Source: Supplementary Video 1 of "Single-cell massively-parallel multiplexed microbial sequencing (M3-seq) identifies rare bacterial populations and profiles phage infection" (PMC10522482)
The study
The authors develop a method to read gene expression in many single bacterial cells under different conditions, and follow up some of the sequencing data with live imaging. One follow-up concerns the gad genes; gadA and gadB encode glutamate decarboxylases, enzymes that consume protons inside the cell.

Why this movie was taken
It is the acid-stress recovery assay. E. coli MG1655 carrying a plasmid with GFP driven by the gadB promoter (PgadB-gfp) were grown in LB to early stationary phase (OD 2.8), acidified to pH 3.0 with HCl for 1 h, then placed on a fresh 1% LB-agarose pad (pH 7.5, 37 °C). Single field, phase contrast (grey) overlaid with GFP (green, a proxy for gadB expression). The methods give one image every 15 min for 8 h, but the file has 47 frames, so the exact timing is unsure. No clock or scale bar is visible in the frames supplied.

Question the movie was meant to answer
What do individual cells do on fresh medium after acid stress, and is this related to their GFP signal at the start?

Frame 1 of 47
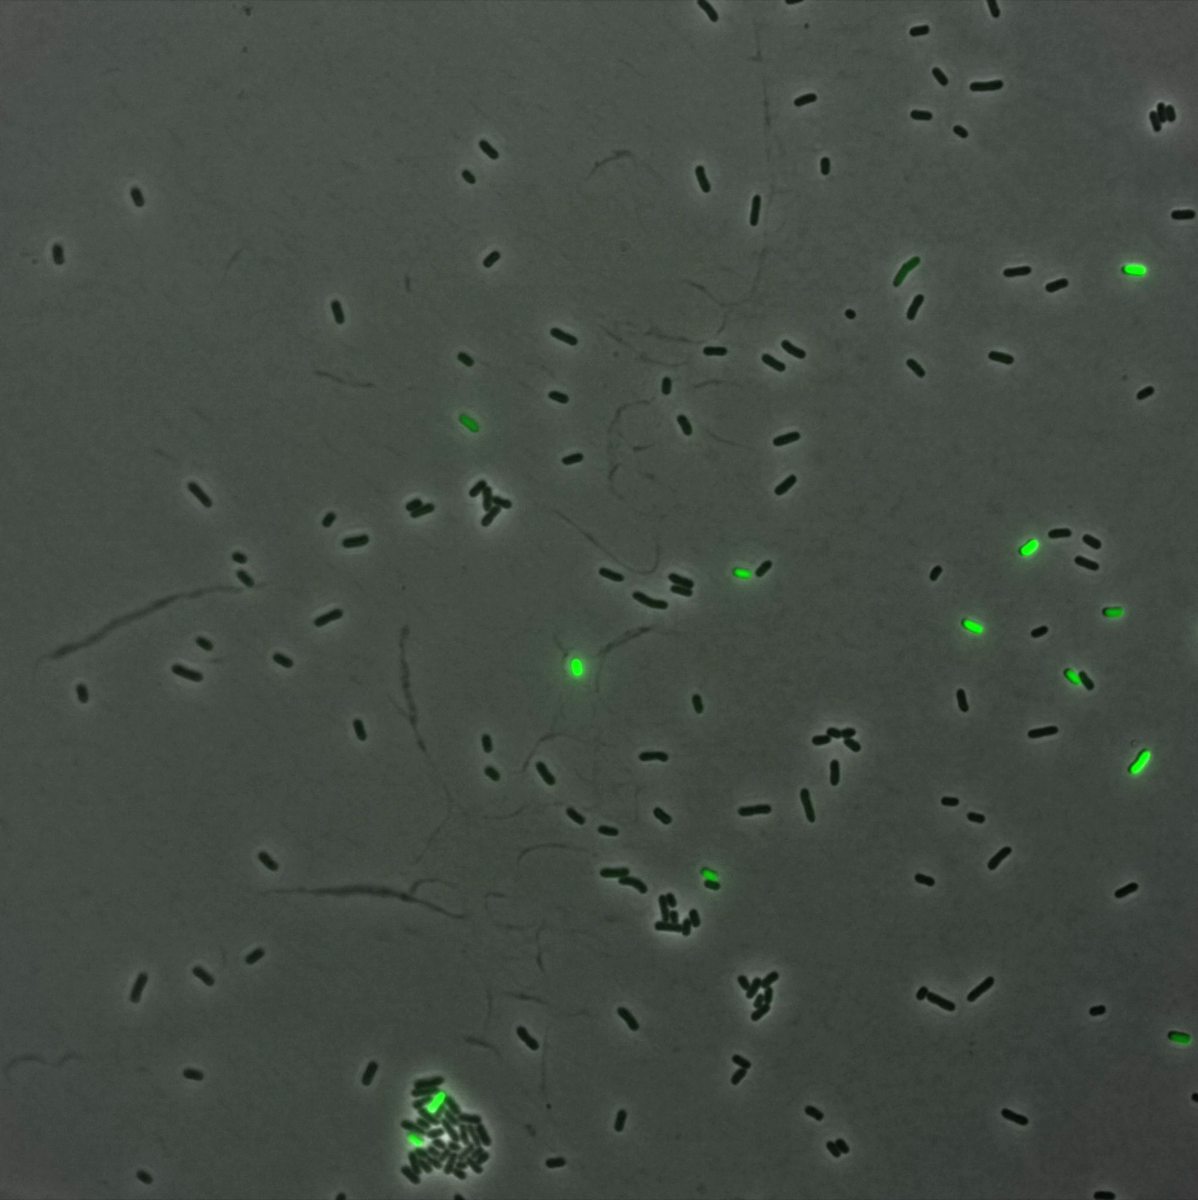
These are *E. coli* cells that have just come out of an hour at pH 3.0 onto fresh, near-neutral LB agarose, where each must repair acid damage and restart growth from early stationary phase. GadA and GadB decarboxylate glutamate to GABA, using up a cytoplasmic proton each time, and the antiporter GadC swaps the GABA for more external glutamate. In other work, RpoS and the GadE/GadX/GadW regulators switch on this system as cells enter stationary phase or meet acid, often unevenly among genetically identical cells.

That unevenness is plain here. Only a dozen or so of well over a hundred cells have strong PgadB-gfp signal, a few are dim, including one longer rod, and most are near background. Even the tight clump contains just a few bright cells among dark neighbours, so local conditions alone probably do not set expression. GFP is long-lived, so it reports accumulated past promoter activity, and plasmid copy number or loss could add to the spread.

Most cells are short, phase-dark rods, as expected after stationary phase. Their dense bodies suggest largely intact cells, but cannot separate living from dead or dormant. The test is which cells elongate and divide, how soon, and whether starting GFP predicts it.

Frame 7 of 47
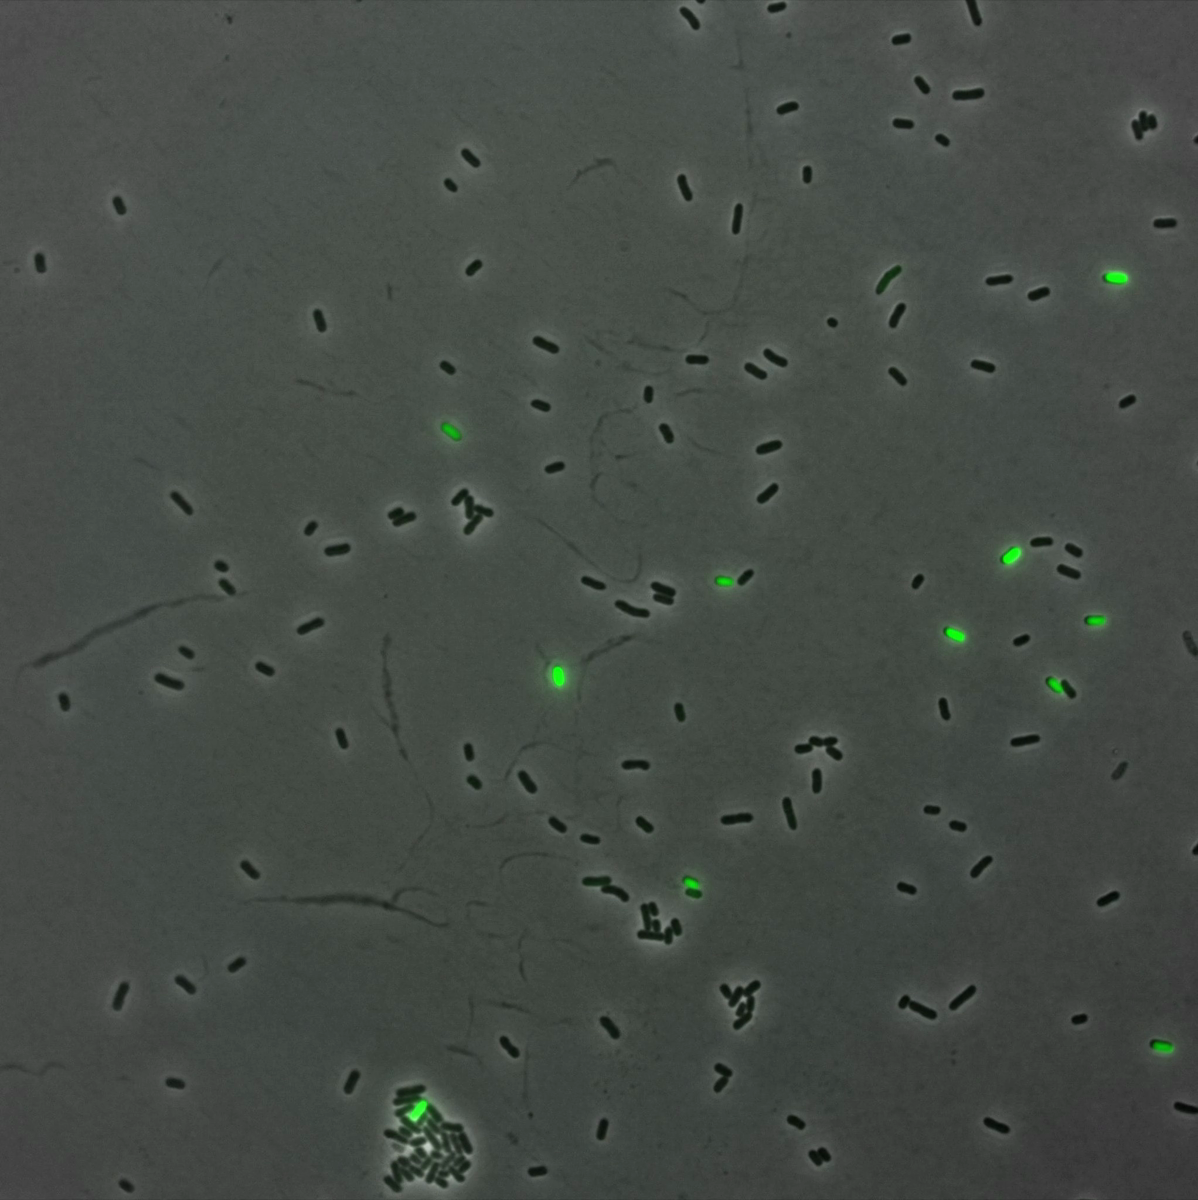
The envelope has failed in three cells, all strongly PgadB-gfp positive. A long rod on the right side of the field goes between frames 1 and 2, a cell at the right edge by frame 6, and one of the two bright cells in the tight clump between frames 6 and 7. Each loses its GFP and dense cytoplasm together and becomes a pale ghost within about one interval, which indicates lysis. Promoter shut-off could not clear stable GFP so fast, and bleaching would not spare the other bright cells. The small round body beside the long rod was there before it burst, so it may be an earlier membrane bleb.

No dark cell clearly lyses, although dark cells are far more numerous. Three events are few, but they hint that some high expressers carry weakened envelopes.

Several intact bright cells gain roughly a quarter to three quarters in GFP without growing. GFP is dimmer in acid, so their cytoplasm may be returning to neutral; chromophore maturation or some new synthesis could do the same. The dim long rod instead loses about half its signal.

Nearly all cells keep their length, with no division. At a nominal 15 min per frame, that is about 90 min of lag, far beyond a healthy LB doubling time. They may be repairing, dormant or already dead.

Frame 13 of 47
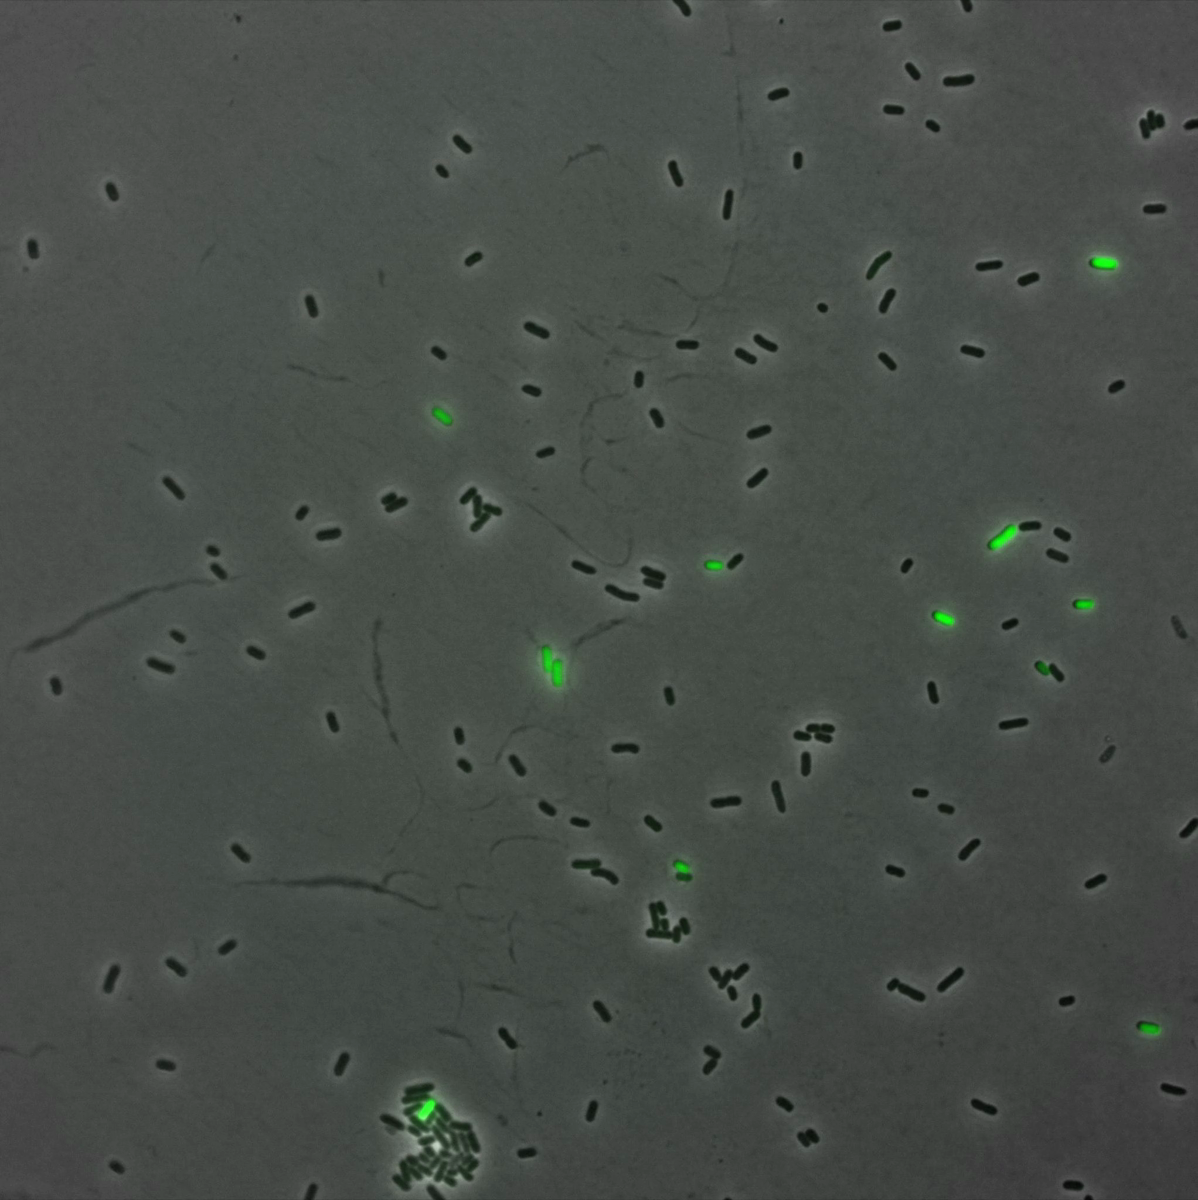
The first cells are leaving lag, and those clearly doing so are strongly PgadB-gfp positive. The bright cell near the centre lengthens from about frame 8, constricts at its middle and divides, leaving two daughters side by side at frame 13. Their lower GFP fits dilution of old protein by growth, with little new synthesis. A second bright cell, beside three dark neighbours, extends to well over its starting length without separating, and one toward the upper right begins to lengthen around frame 12. The visible speed-up comes around frames 10 to 12, nominally over two hours after plating.

The dark cells, including those touching bright ones, show no clear growth, so the same medium is not enough to restart them. High Gad activity may have kept the cytoplasm closer to neutral, sparing proteins and DNA, though GFP could simply mark a broader RpoS-protected state.

High signal does not guarantee recovery: several bright cells stay unchanged, and one touching a dark partner suddenly loses about two thirds of its GFP after frame 8 while staying phase-dark and the same length. The dim long rod also ends near background without growing. Dilution cannot explain either loss, and bleaching would have dimmed the other arrested cells, so slow leakage or proteolysis is likelier.

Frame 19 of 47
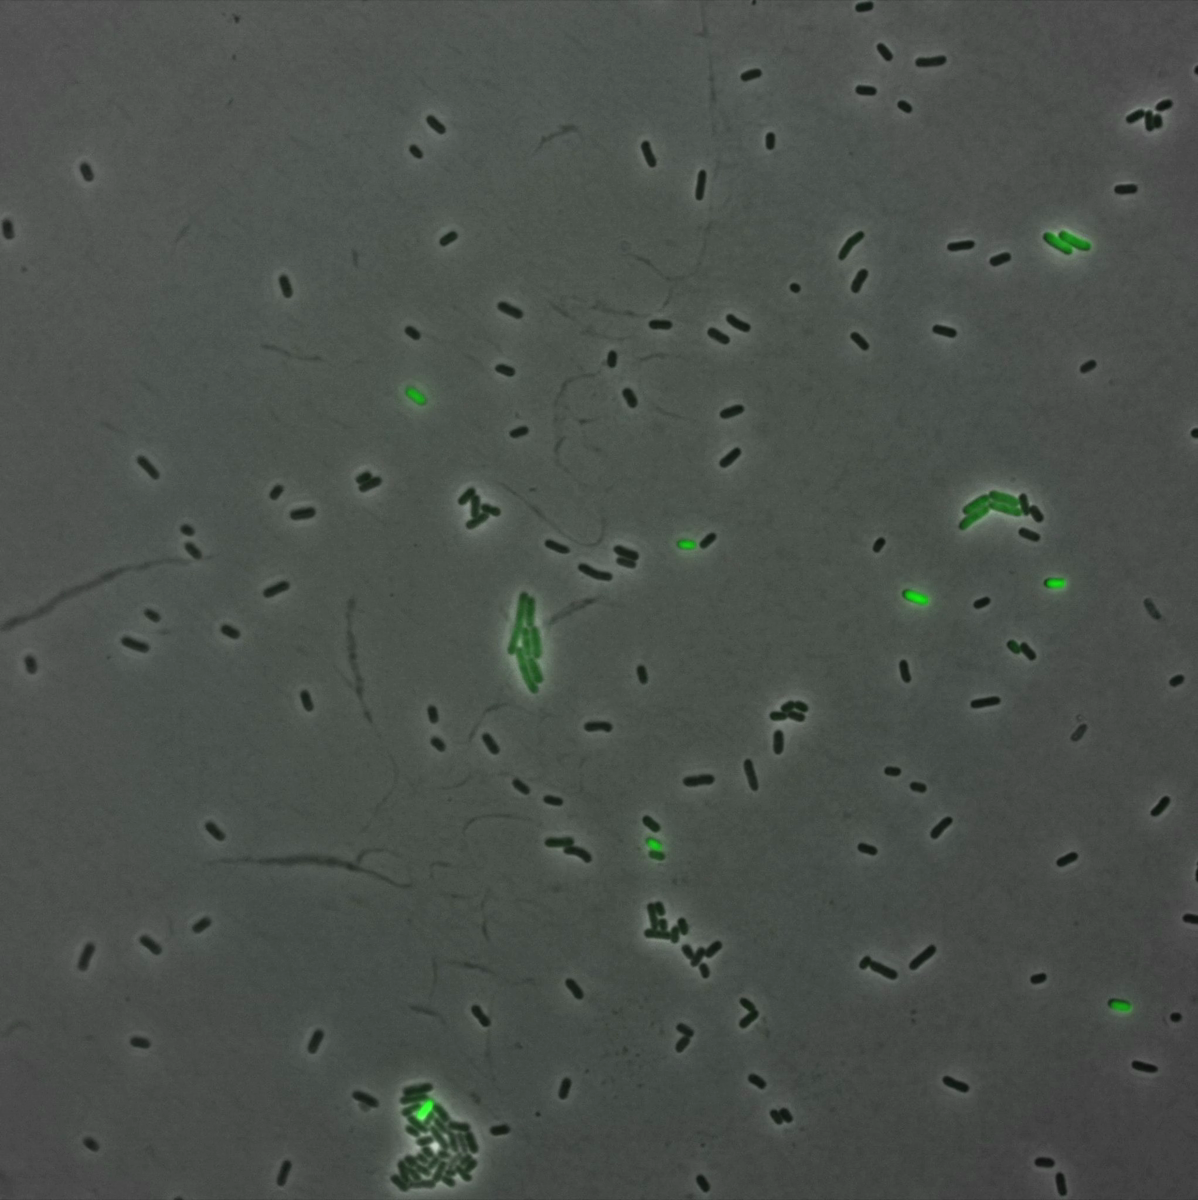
Three strongly PgadB-gfp-positive cells have now founded growing lineages, starting at different times. The central pair becomes a cluster of roughly eight cells. The bright cell beside the dark neighbours divides and reaches about four, and the upper-right cell elongates, constricts and separates into two daughters that slide alongside each other. A fourth bright cell, just below the second lineage, starts to lengthen around frame 18 and is about 15% longer by frame 19.

At the nominal interval the central lineage doubles in about 45 minutes. Healthy *E. coli* in LB usually needs 20 to 25, so either recovery is incomplete or the true interval is shorter.

GFP falls in step with this growth, while several non-growing bright cells stay bright, so dilution explains most of the loss better than bleaching. *gadB* is probably quiet again in the fresh neutral medium. The arrested bright cell touching a dark partner continues its separate, growth-independent loss and nears background.

Dark cells still do not visibly grow; those beside the second lineage are merely swung or pushed aside by its expansion. High starting GFP thus looks linked to recovery but not sufficient for it, since other bright cells remain arrested, and so few lineages cannot show that Gad caused it.

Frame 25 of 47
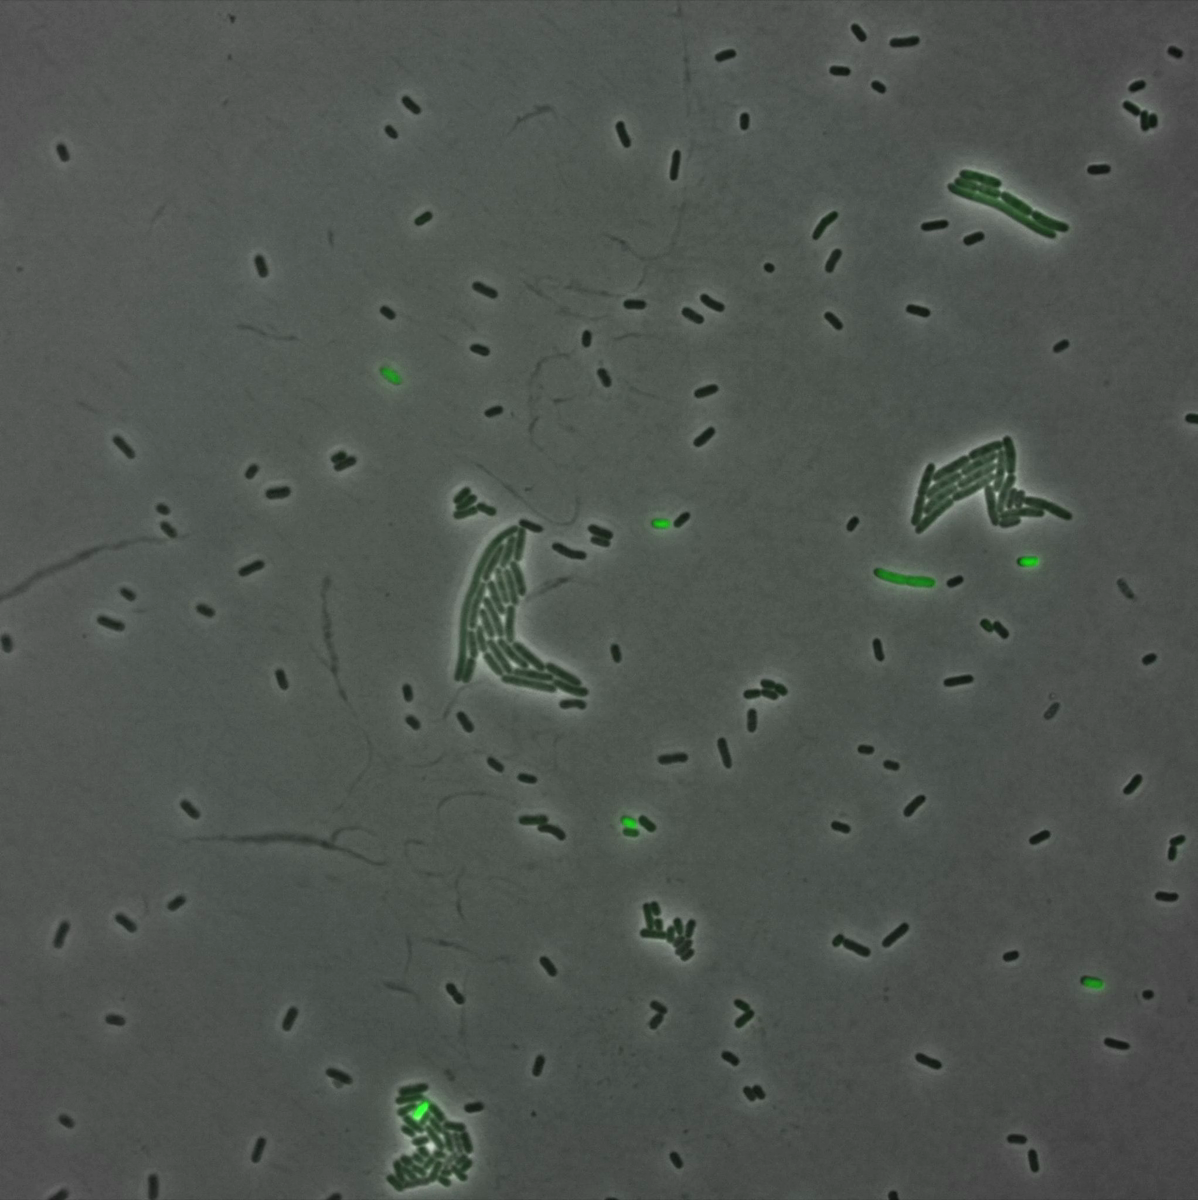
Recovery is uneven even inside the growing lineages: some descendants now grow without dividing. In the upper-right lineage one of the first two daughters stays a single cell and reaches about three ordinary cell lengths, while its sister divides repeatedly. A similar filament, about five cell lengths, lines the outer flank of the central lineage. Acid breaks DNA in *E. coli* O157:H7, and RecA is needed for full acid tolerance [PMC2588596], so an SOS division block is a plausible cause, though nothing here reports it.

The fourth PgadB-gfp-positive founder, which left lag around frame 18, nominally over four hours after plating, has more than doubled its starting length. It bends at mid-cell but has not separated, and its GFP pales as it lengthens. Lag therefore differs by hours even among high expressers.

The lineages double about every 45 to 55 minutes nominally: the central one reaches roughly 25 to 30 cells, the second perhaps 17, and the upper-right about half a dozen. Their rods push one another into bent sheets. Their GFP nears that of the dark cells while several non-growing bright cells stay vivid, so only tracking back to the start identifies the founders as *gadB*-high.

Isolated dark cells still do not grow, and two dark neighbours caught in the second lineage still look like short rods.

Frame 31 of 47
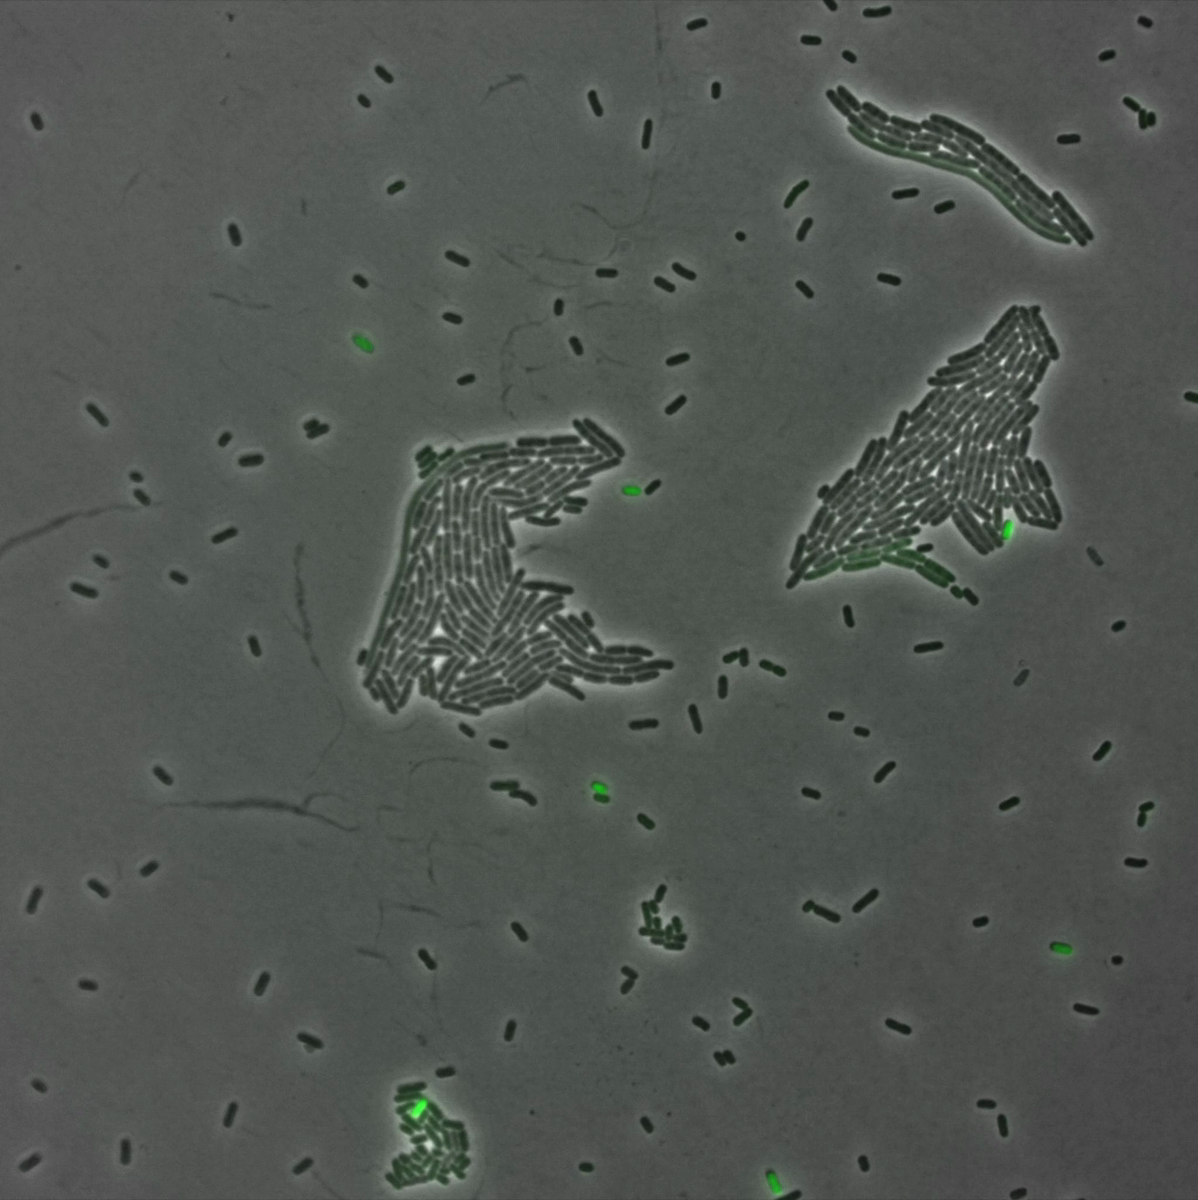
The fourth PgadB-gfp-positive founder divides almost at once. Its two daughters slide past each other and, after roughly two more rounds of division, form a small cluster of about eight cells pressed against the second lineage. Its descendants remain visibly more GFP-positive than those neighbours despite sharing medium and illumination, so their signal reflects fewer divisions since restart. This strengthens the case for dilution over bleaching or a medium-driven change.

The filaments in two lineages persist. The one along the upper-right lineage's flank and the one along the outer flank of the central lineage each reach roughly eight or nine ordinary cell lengths with no visible septum, and both keep slightly more GFP than their relatives. They lengthen more slowly than the lineages around them, doubling in roughly 5 to 7 frames against about 3.5, so they dilute inherited GFP less. These cells have restarted growth but not division, which suggests lasting acid damage.

The central lineage now approaches or exceeds 100 cells, with the second not far behind.

The bright cell below the second lineage is turned by its expansion but does not grow, and other bright cells also stay arrested. Isolated dark cells remain unchanged, as does the one beside the fourth founder, so proximity to growing cells does not rescue them. These may be dead or deeply dormant.

